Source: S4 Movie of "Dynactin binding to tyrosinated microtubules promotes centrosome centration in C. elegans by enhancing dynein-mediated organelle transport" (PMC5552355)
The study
Dynactin is a multi-subunit activator of the microtubule motor dynein, and its largest subunit, p150 (DNC-1), has a microtubule-binding CAP-Gly domain. The authors edit the worm genome to change this domain and test what its microtubule binding does in the first embryonic division.

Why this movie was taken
It compares a control embryo (left, p150dnc-1 Wild Type) with an embryo carrying the CAP-Gly point mutation F26L (right), equivalent to human F52L, found in a patient with Perry Syndrome-like symptoms. Both are one-cell embryos in metaphase, anterior to the left. Both express GFP::p50 (DNC-2), a GFP-tagged dynactin subunit, which reports where dynactin is. It is the only marker named for this movie; microtubules are not labelled separately. The display appears to be inverted greyscale, so darker means more GFP. Each frame is a single confocal section at the cortex, where arriving microtubule ends can be viewed end-on. Frames are 0.2 s apart (99 frames, about 20 s of real time); playback is 30 frames per second. The caption gives a 10 µm scale bar. No clock is visible in the frames checked.

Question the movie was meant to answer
How is dynactin distributed at the cortex over time, and does the F26L mutation make any difference to this?

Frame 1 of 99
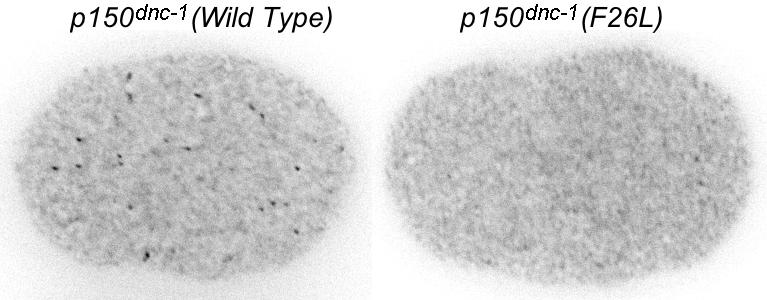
In metaphase of the one-cell embryo, the spindle's two centrosomes send astral microtubules out to the cortex. From other work, dynein anchored there by the GPR-1/2–LIN-5 complex pulls on these microtubules and so positions the spindle. Dynactin helps dynein work, and the CAP-Gly domain of p150 can bind microtubules and plus-end proteins of the EB family, so dynactin may ride to the cortex on growing plus ends. GFP::p50 reports the complex through a different subunit, so the movie asks whether one CAP-Gly substitution changes where dynactin gathers.

In the control, dynactin is concentrated in roughly twenty compact foci scattered over both anterior and posterior cortex, above a diffuse pool. Some foci are short streaks, as expected if dynactin coats the last stretch of a microtubule meeting the cortex at an angle; without a microtubule marker, that identity is an inference. In the F26L embryo a comparable diffuse pool remains, so p50 is present, but the cortex has almost no strong foci, only a few faint ones, including two toward the posterior. Probably the mutant complex is poorly recruited to microtubule ends, though fewer arriving microtubules or a slightly different focal plane could look similar. A single time point cannot show how long foci last.

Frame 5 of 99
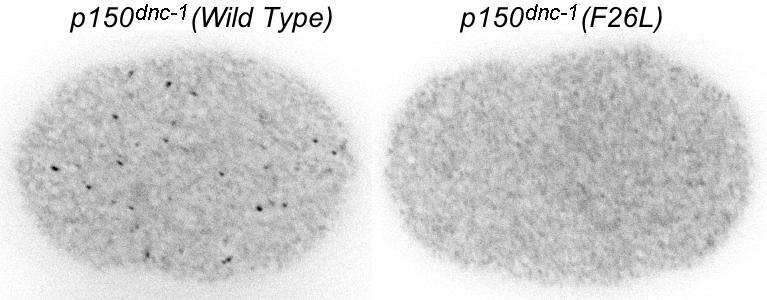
Dynactin in the control is turning over at the cortex within less than a second, focus by focus, while the overall population stays similar. A pair in the posterior half fades over about 0.6 s and a focus near the posterior margin is gone by the second frame. New ones appear in both halves, several reaching full strength within two or three frames. Most appear or fade nearly in place, and one near the anterior pole persists throughout, so lifetimes vary.

This fits microtubule ends arriving nearly end-on, carrying dynactin, and losing it when growth stops or the microtubule shrinks. In other work on this embryo, astral microtubules typically stay at the cortex for about a second. It argues against foci being purely stable cortical anchors, although ends leaving the thin section would also vanish.

The F26L embryo gains no comparable foci: of its two posterior spots, one is lost almost at once and the other weakens. Its deficit is therefore not a single-frame accident, and probably reflects poor loading onto ends.

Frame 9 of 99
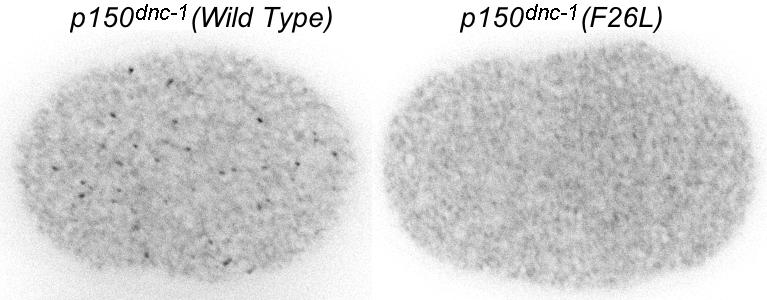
Dynactin keeps cycling through cortical foci in the control, and even its brightest sites prove temporary. The strong focus near the anterior pole, present since the first frame, dims to about half over these 0.8 s, and a strong posterior focus fades to a faint remnant. Meanwhile, a posterior focus that was barely detectable builds steadily across the whole interval into one of the strongest. A few foci, including one at the posterior half's margin, persist, so the population is maintained while its members change.

Gradual gain and loss nearly in place suggest that the amount of dynactin on a microtubule end changes as it arrives and then stops growing or shrinks. An end moving in depth through the section would look similar. The fading of the anterior-pole focus weakens the case for it being a long-lived anchor.

In the F26L embryo the diffuse pool remains, but no focus of control strength forms; its faint specks barely exceed frame-to-frame flicker. The deficit now spans 1.6 s, consistent with poor dynactin recruitment to microtubule ends.

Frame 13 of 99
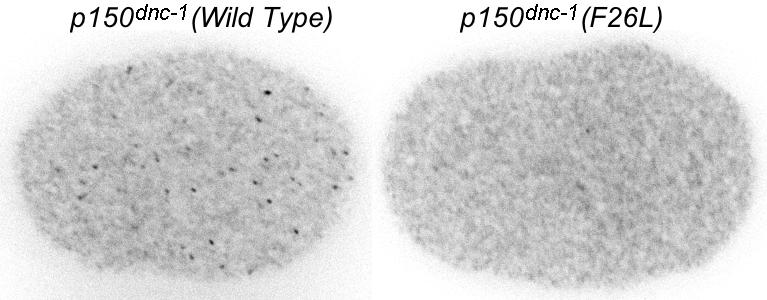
Dynactin keeps arriving at new cortical sites in the control as older foci disperse. In the posterior half, one of the strongest foci so far goes from barely detectable to full strength in about 0.6 s, while its neighbour persists for the whole 0.8 s. Over the same interval several anterior foci fade or vanish. Neighbouring sites therefore gain and lose dynactin independently, as expected if each follows its own microtubule end rather than a cortex-wide signal. The strong foci now lie mostly in the posterior half, but one moment cannot separate a real bias from chance.

The F26L embryo now shows one small focus near mid-embryo, visible for at least two frames, and a short streak of similar strength beside it. Both are weaker than the control's strong foci. Mutant dynactin can therefore probably still gather at an occasional microtubule end, so the defect looks like a severe reduction in recruitment rather than complete loss. Small aggregates or brief clustering could also explain such rare spots.

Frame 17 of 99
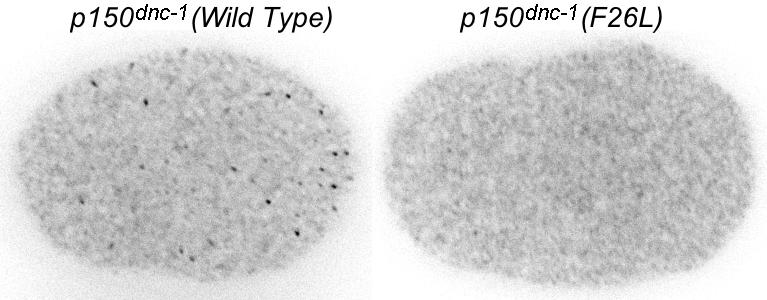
Dynactin foci in the control continue to turn over, and one can now be followed from its loading into its decline. The strongest posterior focus, which built up in the previous interval, holds for about 0.4 s and then loses about half its signal, but it is still visible in the current frame, already more than a second after it first appeared. Other work puts the residence of EB1-marked astral ends at the cortex near one second (PMC5071606), so this one is at least typical. Its neighbour is lost sooner, while a new focus brightens close by and two others strengthen over three to four frames in the anterior half. Several posterior foci last the whole 0.8 s, so some ends probably stay longer or keep their dynactin longer.

Several foci now crowd the posterior pole. Pulling is known to be stronger posteriorly, but local microtubule arrival could explain this without preferential dynactin recruitment.

In the F26L embryo, the small mid-embryo focus fades within one or two frames, and two other weak specks follow, one posterior and one anterior, each lasting two or three frames. Their brevity argues against stable aggregates, and suggests that mutant dynactin neither accumulates strongly nor stays long at these sites.

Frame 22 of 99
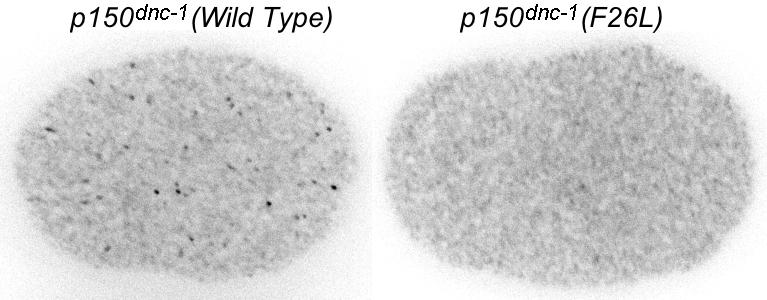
Dynactin redistributes among cortical sites in the control over this 1.0 s, with gains in one region and losses in another. The crowd at the posterior pole thins as a close pair disappears and a strong focus further forward fades out. A strong anterior focus dims stepwise to less than half. Meanwhile, a pair just anterior to mid-embryo builds from faint specks to full strength over about 0.6 s, and a streak appears near the anterior pole, probably dynactin along a microtubule end lying obliquely at the cortex. The posterior crowding was therefore at least partly a transient cluster of arrivals.

One focus at the posterior margin lasts the whole second. Another, further forward, dims and then recovers in place, so an apparently long-lived site may be one end reloading dynactin or two ends arriving in succession.

The F26L embryo shows only a weak, blurred spot near mid-embryo in the last two frames, barely above the diffuse pool. The recruitment deficit now spans about 4 s.

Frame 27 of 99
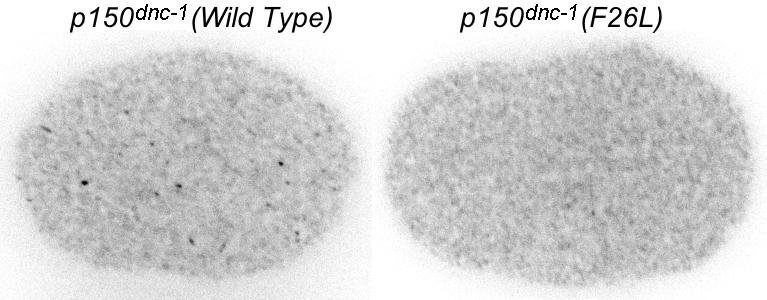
Dynactin is lost from several established control sites over this 1.0 s while new ones load quickly. The posterior-margin focus that lasted the previous second fades over about 0.6 s, so it too was temporary, and the strong focus further forward declines gradually. In the anterior half, a focus reaches full strength within about 0.4 s and stays strong; another builds in the posterior half over the last three frames. Loading often looks faster than loss, as expected if growing ends arrive already carrying dynactin and then shed it, though movement through the section could contribute.

Both members of the pair near mid-embryo fade. A separate focus right beside one of them builds up as it goes, so close sites fill and empty independently and a hand-over between two ends can look like recovery at one. The anterior-pole streak lasts throughout. The number of strong foci falls by about half, probably a fluctuation in arrivals, or a slight focus change.

The F26L embryo forms one small speck just behind mid-embryo, strengthening over two or three frames but remaining weak. This supports severely reduced rather than abolished recruitment.

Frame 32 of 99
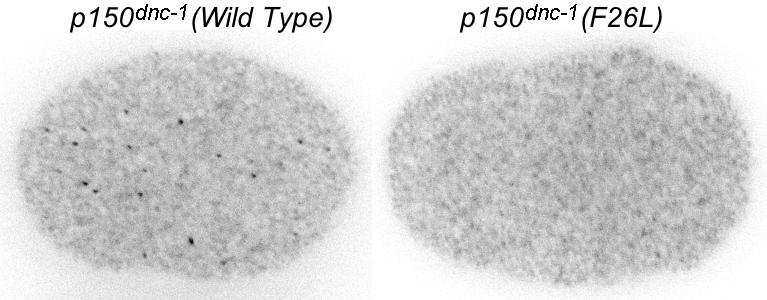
Dynactin repopulates the control cortex over this 1.0 s, with new foci outnumbering losses, mainly in the anterior half. One focus near mid-embryo builds from barely detectable to among the strongest in about 0.6 s, and several weaker ones join it. Meanwhile, the anterior-pole streak fades to a trace within about 0.6 s and only partly returns, and the strong posterior focus and the remaining one just ahead of mid-embryo fade over several frames. The earlier dip in number was therefore temporary, probably a fluctuation in microtubule arrivals.

The strong anterior focus seen previously lasts the whole interval, so it has outlived the roughly one-second typical residence; a second focus appears beside it without displacing it. This end may have paused at the cortex, or successive ends may have arrived at almost the same place.

In the F26L embryo, the speck behind mid-embryo weakens at once and is gone within 0.4 s. Another faint speck then persists near mid-embryo for about three frames without strengthening, consistent with mutant dynactin loading only weakly when it reaches an end.

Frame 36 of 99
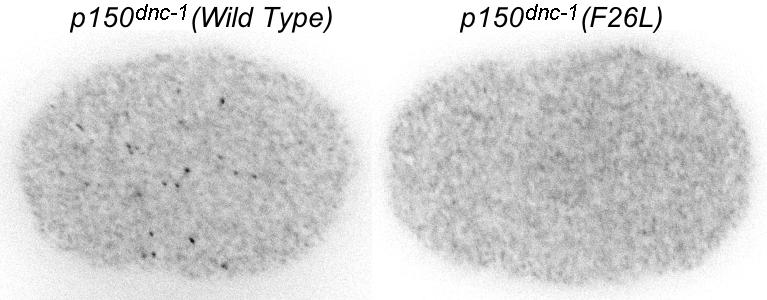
Dynactin shifts to a new set of cortical sites in the control over these 0.8 s. A close pair of strong anterior foci holds for about 0.2 s, then dims and is gone or nearly so, and a strong mid-embryo focus fades more gradually. Meanwhile, another mid-embryo focus builds from faint to strong within about 0.4 s, a second develops in the posterior half, and smaller ones join them. A focus close to mid-embryo stays strong throughout. In the posterior half, one focus briefly carries a thin tail, then only separate spots remain along that line. This probably reflects dynactin on a microtubule running obliquely along the cortex, losing its coat unevenly, though two nearby ends could look alike.

In the F26L embryo, a speck near mid-embryo, close to but distinct from the earlier faint one, strengthens for one frame and disperses within the next 0.4 s. Brief, weak loading therefore still fits; no control-strength focus has formed in 7 s.

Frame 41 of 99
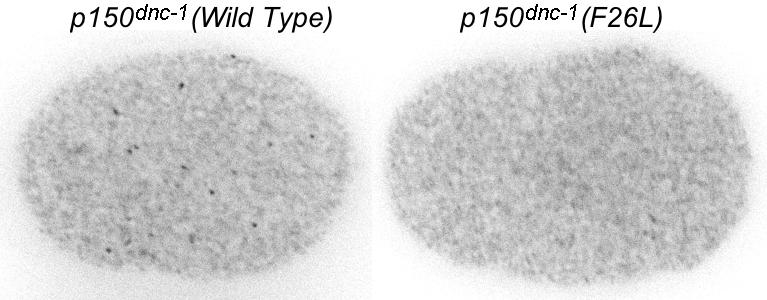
Dynactin in the control again leaves one set of cortical sites as others load, keeping foci in both halves. The strong mid-embryo focus holds for about 0.6 s and then loses about half its signal, while a strong posterior-half focus dims to a short, faint tail and is essentially gone within 0.8 s. Meanwhile one anterior focus goes from faint to full strength in about 0.6 s, and two in the posterior half build over a similar time, so ends in both halves load at comparable rates here. A weak, close anterior pair lasts the whole second, so strong loading is not needed for persistence.

The F26L embryo briefly shows two faint specks near and behind mid-embryo, each visible for two frames and then gone, before a small streak appears farther posterior. The streak's shape hints at mutant dynactin on an oblique microtubule end, supporting weak residual recruitment. No control-strength focus has formed in 8 s.

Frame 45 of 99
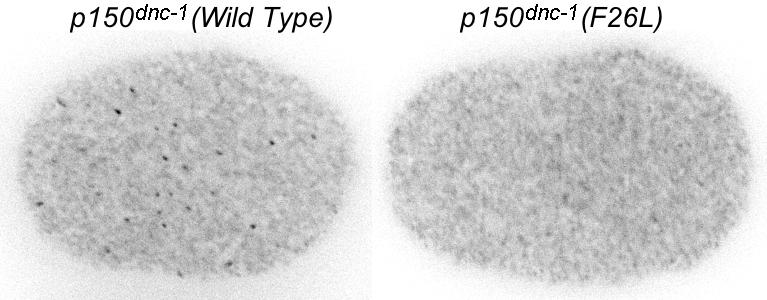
Dynactin loads onto more cortical sites in the control over these 0.8 s, chiefly in the anterior half, where small foci gather just ahead of mid-embryo and another builds from barely detectable to strong within about 0.4 s. These probably mark a burst of microtubule arrivals. Loading rates differ: one posterior focus strengthens slowly across the whole interval, while another dims and recovers in place. The strong anterior focus persists and strengthens, but one near the anterior margin brightens and then loses about half its signal within about 0.4 s. Residence at a site and the amount of dynactin held there can therefore change separately, though small depth movements could mimic the slower changes.

In the F26L embryo, the posterior streak weakens but leaves a faint signal at nearly the same place, slightly clearer by the end; another weak speck near mid-embryo lasts two frames. This weakens my earlier suggestion that mutant dynactin never stays long. Poor accumulation, rather than uniformly brief residence, may be its main defect, although such faint signals approach background.

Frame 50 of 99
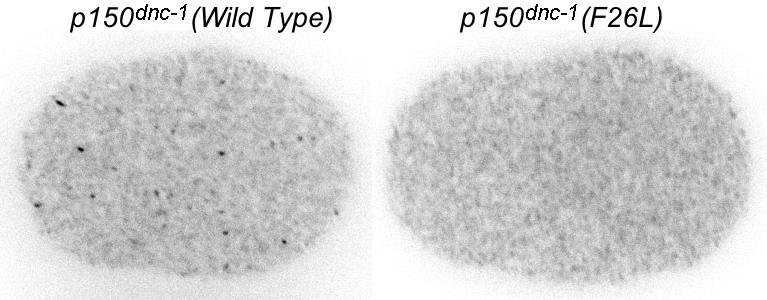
Dynactin concentrates at fewer but stronger control sites over this 1.0 s. An oblique streak near the anterior margin accumulates dynactin steadily and contracts into a short, intense one, while a second anterior focus goes from faint to strong within about 0.4 s and then holds. A focus just behind mid-embryo strengthens too, and a posterior focus loads within about 0.4 s and remains. Meanwhile, the persistent anterior focus finally dims over three or four frames to a trace, two posterior foci fade, and most of the small foci near mid-embryo weaken or disperse, as expected after a transient burst of arrivals. The streak's slow gain probably reflects continued loading on one microtubule end, or the end tilting into the section.

In the F26L embryo, the lingering posterior signal brightens again at the same site for about 0.4 s, into the strongest mutant focus so far, then weakens through a short oblique streak to near background. The site has now held signal for nearly 2 s, yet even at its best it reaches only about half the strength of the strongest control foci. Its orientation and persistence suggest one microtubule end carrying little dynactin, supporting poor accumulation rather than uniformly brief residence. No strong, control-like focus has formed in nearly 10 s.

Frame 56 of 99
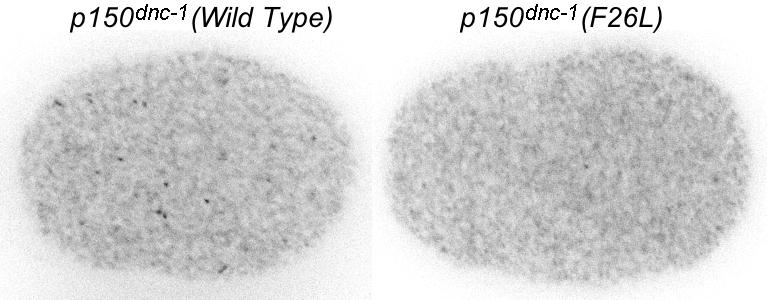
Dynactin leaves the strongest control sites over this 1.2 s and gathers at others, many near mid-embryo. The intense anterior-margin streak, which loaded steadily in the last interval, holds for about 0.6 s and then falls to about half over the next 0.6 s. Gain and loss there are both slow, so the fast-load, slow-loss pattern I noted earlier is not general. The other strong anterior focus declines steadily over about a second and disappears, and the posterior focus that had loaded quickly fades too. Meanwhile a close pair and a neighbour just ahead of mid-embryo build within about 0.6 s, and a focus just behind it loads early and stays for about a second, probably a fresh cluster of microtubule arrivals. A focus at the posterior half's lateral margin weakens into a short oblique streak, perhaps dynactin thinning along a slanted end.

In the F26L embryo, the clearest signal is one small speck just behind mid-embryo in the current frame, so its persistence is unknown. The deficit now spans 11 s.

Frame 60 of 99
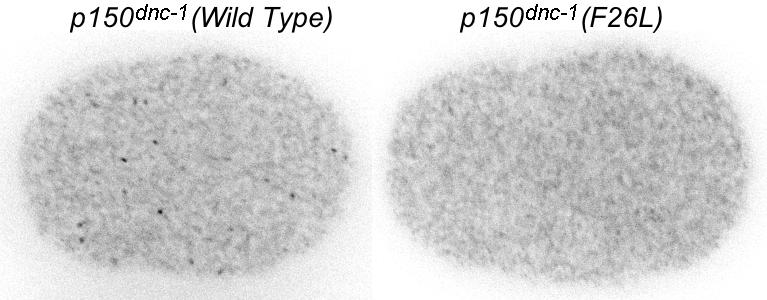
Dynactin in the control disperses from part of the recent mid-embryo cluster and loads onto sites nearer both poles over these 0.8 s. One member of the close pair ahead of mid-embryo fades across the interval, while its partner strengthens, so neighbours in the same burst probably sit on separate microtubule ends that release dynactin independently. Two nearby foci are lost as well, one within about 0.4 s, and the anterior-margin remnant finally disappears. Meanwhile, another pair builds over two to three frames near the anterior lateral margin, as do two foci toward the posterior pole, suggesting fresh arrivals in both halves rather than a posterior-only bias. An older anterior focus weakens, then strengthens at nearly the same place, which could mean reloading, a second arriving end or a small depth change.

In the F26L embryo, the speck behind mid-embryo weakens within one frame and soon merges into background. One weak anterior speck then lasts about three frames without building up, again consistent with poor dynactin recruitment after nearly 12 s.

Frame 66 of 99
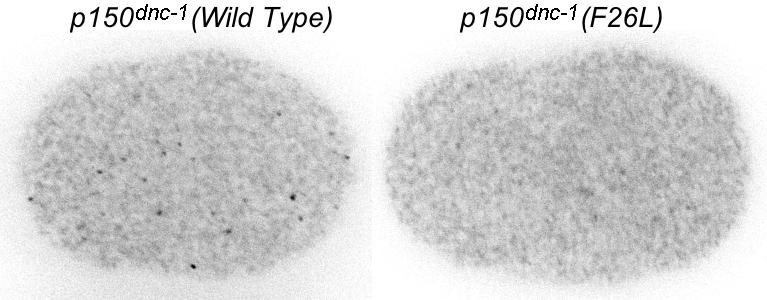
Dynactin builds up at a few long-lasting control sites over this 1.2 s, while leaving others. A posterior focus stays in place throughout and strengthens to among the brightest, and one at the lateral margin near mid-embryo also gains steadily, so both outlast the roughly one-second typical residence. Probably these microtubule ends pause while dynactin keeps loading, though successive arrivals or a slow tilt into the section could look the same. Meanwhile a strong anterior focus brightens, holds for about 0.6 s and then fades to about half, the anterior-margin pair disperses, and the surviving partner of the mid-embryo pair finally dims. A focus at the anterior pole goes from faint to strong within about 0.4 s, so fast and slow loading occur side by side.

The F26L embryo holds a weak, blurred spot in the posterior half for about 0.8 s without strengthening. If real, it again fits poor accumulation rather than uniformly brief residence. No control-strength focus has formed in 13 s.

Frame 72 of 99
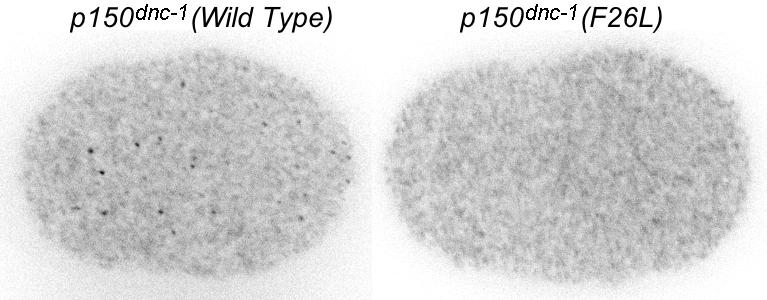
Dynactin leaves even its most heavily loaded control sites over this 1.2 s, while more gathers in the anterior half. The strongest posterior focus declines steadily and is gone by the end, and the lateral-margin focus near mid-embryo disperses by about 0.8 s. Both had seemed unusually durable, so steady loading does not make a permanent anchor; these microtubule ends probably paused before shrinking or releasing dynactin. Two further posterior foci load strongly within about 0.4 to 0.6 s; one is already lost by the end and the other is weakening. Anteriorly, two foci appear within about 0.4 to 0.6 s, an older one strengthens in place after weakening, and another reaches nearly full strength in the last frames. A focus just ahead of mid-embryo dims and recovers at the same place, so reloading or a second arriving end can prolong occupancy.

In the F26L embryo, a weak spot just behind mid-embryo drops to near background within 0.2 s and lingers there for about 0.6 s. A faint posterior speck then appears, with a thin oblique trace, possibly mutant dynactin sparsely coating a microtubule lying along the cortex. The trace is close to background, so this is tentative. No control-strength focus has formed in 14 s.

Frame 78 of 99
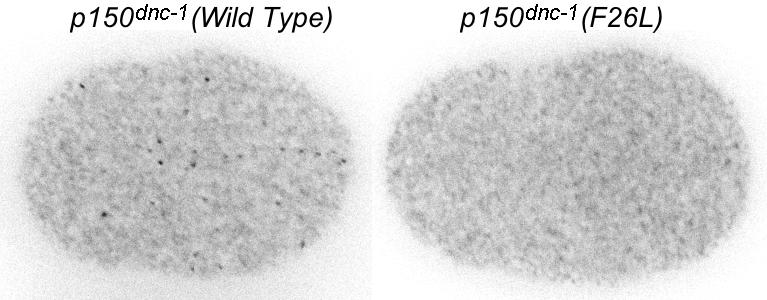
Dynactin in the control leaves a strong anterior pair over this 1.2 s and loads onto other sites. Both members stay strong for about 0.4 to 0.6 s, weaken together and are reduced to traces by the end, while a third focus nearby gains dynactin and persists. Just ahead of mid-embryo, two foci build within about 0.4 to 0.6 s, and another appears at the anterior lateral margin and strengthens. A posterior focus builds and fades within the interval.

In the last two frames, several small foci form an irregular row running along the posterior cortex toward the pole. This could be dynactin distributed along a microtubule lying flat against the cortex, rather than only at its end, but several ends arriving along a similar path would look alike.

In the F26L embryo, the oblique trace breaks up within a frame or two. Farther posterior, faint signal lingers around the earlier speck, briefly as a short streak, without strengthening. If real, it again suggests poor accumulation; no control-strength focus has formed in over 15 s.

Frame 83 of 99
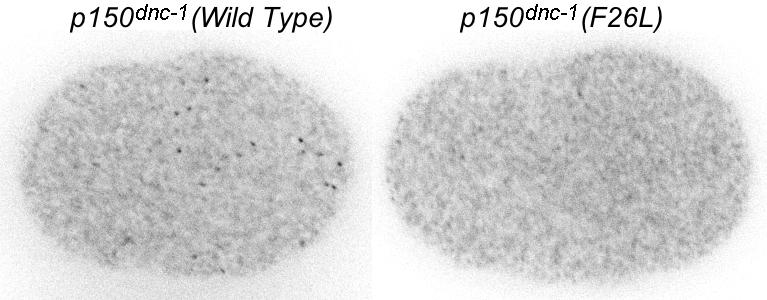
Dynactin in the control shifts toward the posterior pole over this 1.0 s, with several foci strengthening there while anterior sites empty. The strong anterior focus loses most of its signal within 0.4 s, and the pair ahead of mid-embryo fades to traces within about 0.6 s. The anterior-margin focus holds for 0.6 s before fading. Meanwhile, one focus near the posterior pole stays strong for most of the interval, a close pair builds beside it, and another strengthens slightly off the earlier row. The posterior lateral-margin focus persists throughout, so unloading rates again differ between sites.

Parts of the row last for several frames, but its members fade or strengthen independently and new foci form off its line. This weakens the idea of one flat microtubule and favours several ends arriving along a similar path, though uneven coating remains possible.

In the F26L embryo, the lingering posterior signal disperses into background. A faint streak near the lateral margin strengthens only in the last frame, so its persistence is unknown. The recruitment deficit now spans over 16 s.

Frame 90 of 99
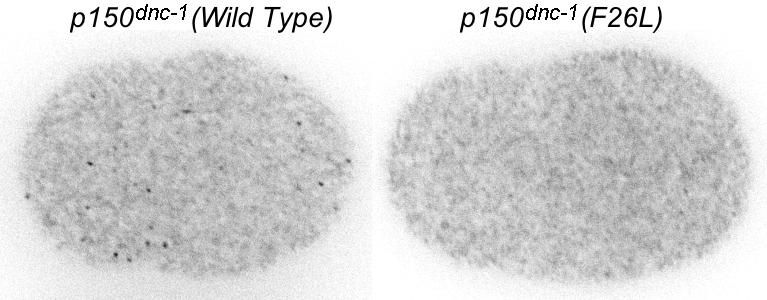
Dynactin in the control swings back toward the anterior half over this 1.4 s, while posterior sites unload one by one. A close pair near the posterior pole stays loaded for about 1 s and then fades, and another pair beside it is lost within about 0.6 s. At the pole's edge, one focus fades as a second loads just beside it, peaks after about a second and weakens, as if one microtubule end replaced another. Meanwhile, several foci gather along the anterior lateral margin, and one farther inside strengthens and lasts about 1 s, probably marking a fresh burst of microtubule arrivals. The posterior concentration in my last note was therefore largely transient.

Near mid-embryo, two small foci give way to a short streak. Over the last 0.4 s the streak starts to slide along its own axis toward the anterior, whereas most foci stay nearly in place. It is probably dynactin on a microtubule end growing along the inner face of the cortex.

In the F26L embryo, the faint lateral streak shrinks to a speck and is gone within about 0.8 s, without strengthening. Brief, weak recruitment still fits; no control-strength focus has formed in nearly 18 s.

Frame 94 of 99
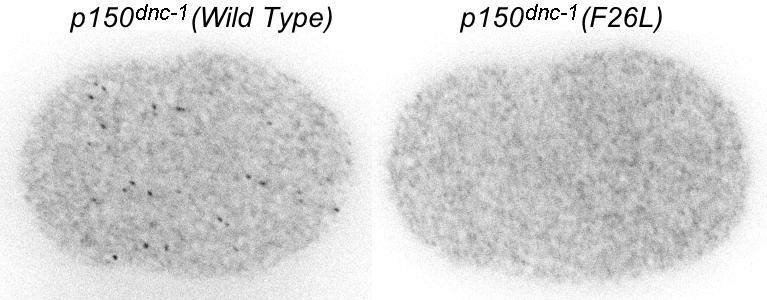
Dynactin in the control loads onto several new cortical sites over these 0.8 s, some as close pairs. In the posterior half, one pair appears by 0.4 s and strengthens while another emerges later, nearer mid-embryo; in the anterior half, a new focus forms beside an established one and both persist. Each pair could be two microtubule ends arriving along similar paths or one obliquely lying microtubule coated unevenly.

The mid-embryo streak keeps its length and slides steadily toward the anterior, covering about 2% of the embryo's length, or roughly 1 µm/s if the embryo is about 50 µm long. Astral microtubules here are reported to grow at about 0.7 µm/s (PMC5071606), so this is probably a growing end carrying dynactin along the cortex.

A small cluster also builds near the anterior lateral margin, opposite the earlier burst. Elsewhere, a strong anterior focus fades to a trace within 0.4 s, whereas a posterior one holds for 0.4 s before fading.

The F26L embryo shows only weak specks, one anterior for two or three frames and one near the posterior pole. No control-strength focus has formed in over 18 s, consistent with severely reduced recruitment to microtubule ends.

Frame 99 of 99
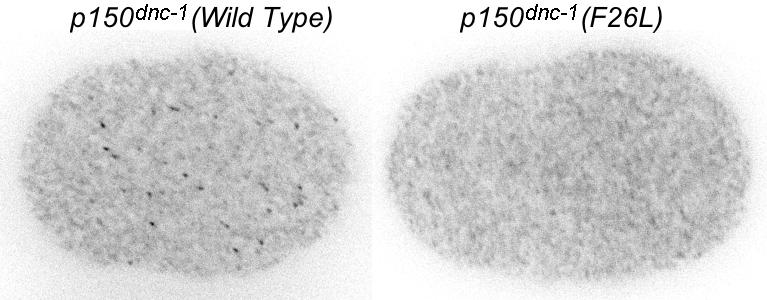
Dynactin is still cycling through cortical sites in the control when the movie ends. The anterior lateral-margin cluster on one side loses much of its signal within about 0.4 s, and the strong focus opposite fades over about 0.8 s. Meanwhile an anterior pair loads within 0.4 s and holds, two foci near mid-embryo build within the last 0.4 to 0.6 s, and several more gather toward the posterior pole. One anterior focus strengthens over the whole second. The mid-embryo streak goes on sliding toward the anterior and gains dynactin for about 0.6 s before weakening, as a growing end would if it kept its coat while extending.

The F26L embryo shows a short, faint posterior streak for about 0.8 s, close to where one appeared about 9 s into the movie, and, for at least 0.4 s, a small speck near mid-embryo. Neither strengthens to the level of strong control foci, so weak residual recruitment still fits.

Over nearly 20 s, F26L nearly abolishes strong cortical dynactin foci while the diffuse pool remains. Probably the altered CAP-Gly domain loads poorly onto microtubule ends, but without a microtubule marker, fewer arriving ends cannot be excluded, and each genotype is one embryo.

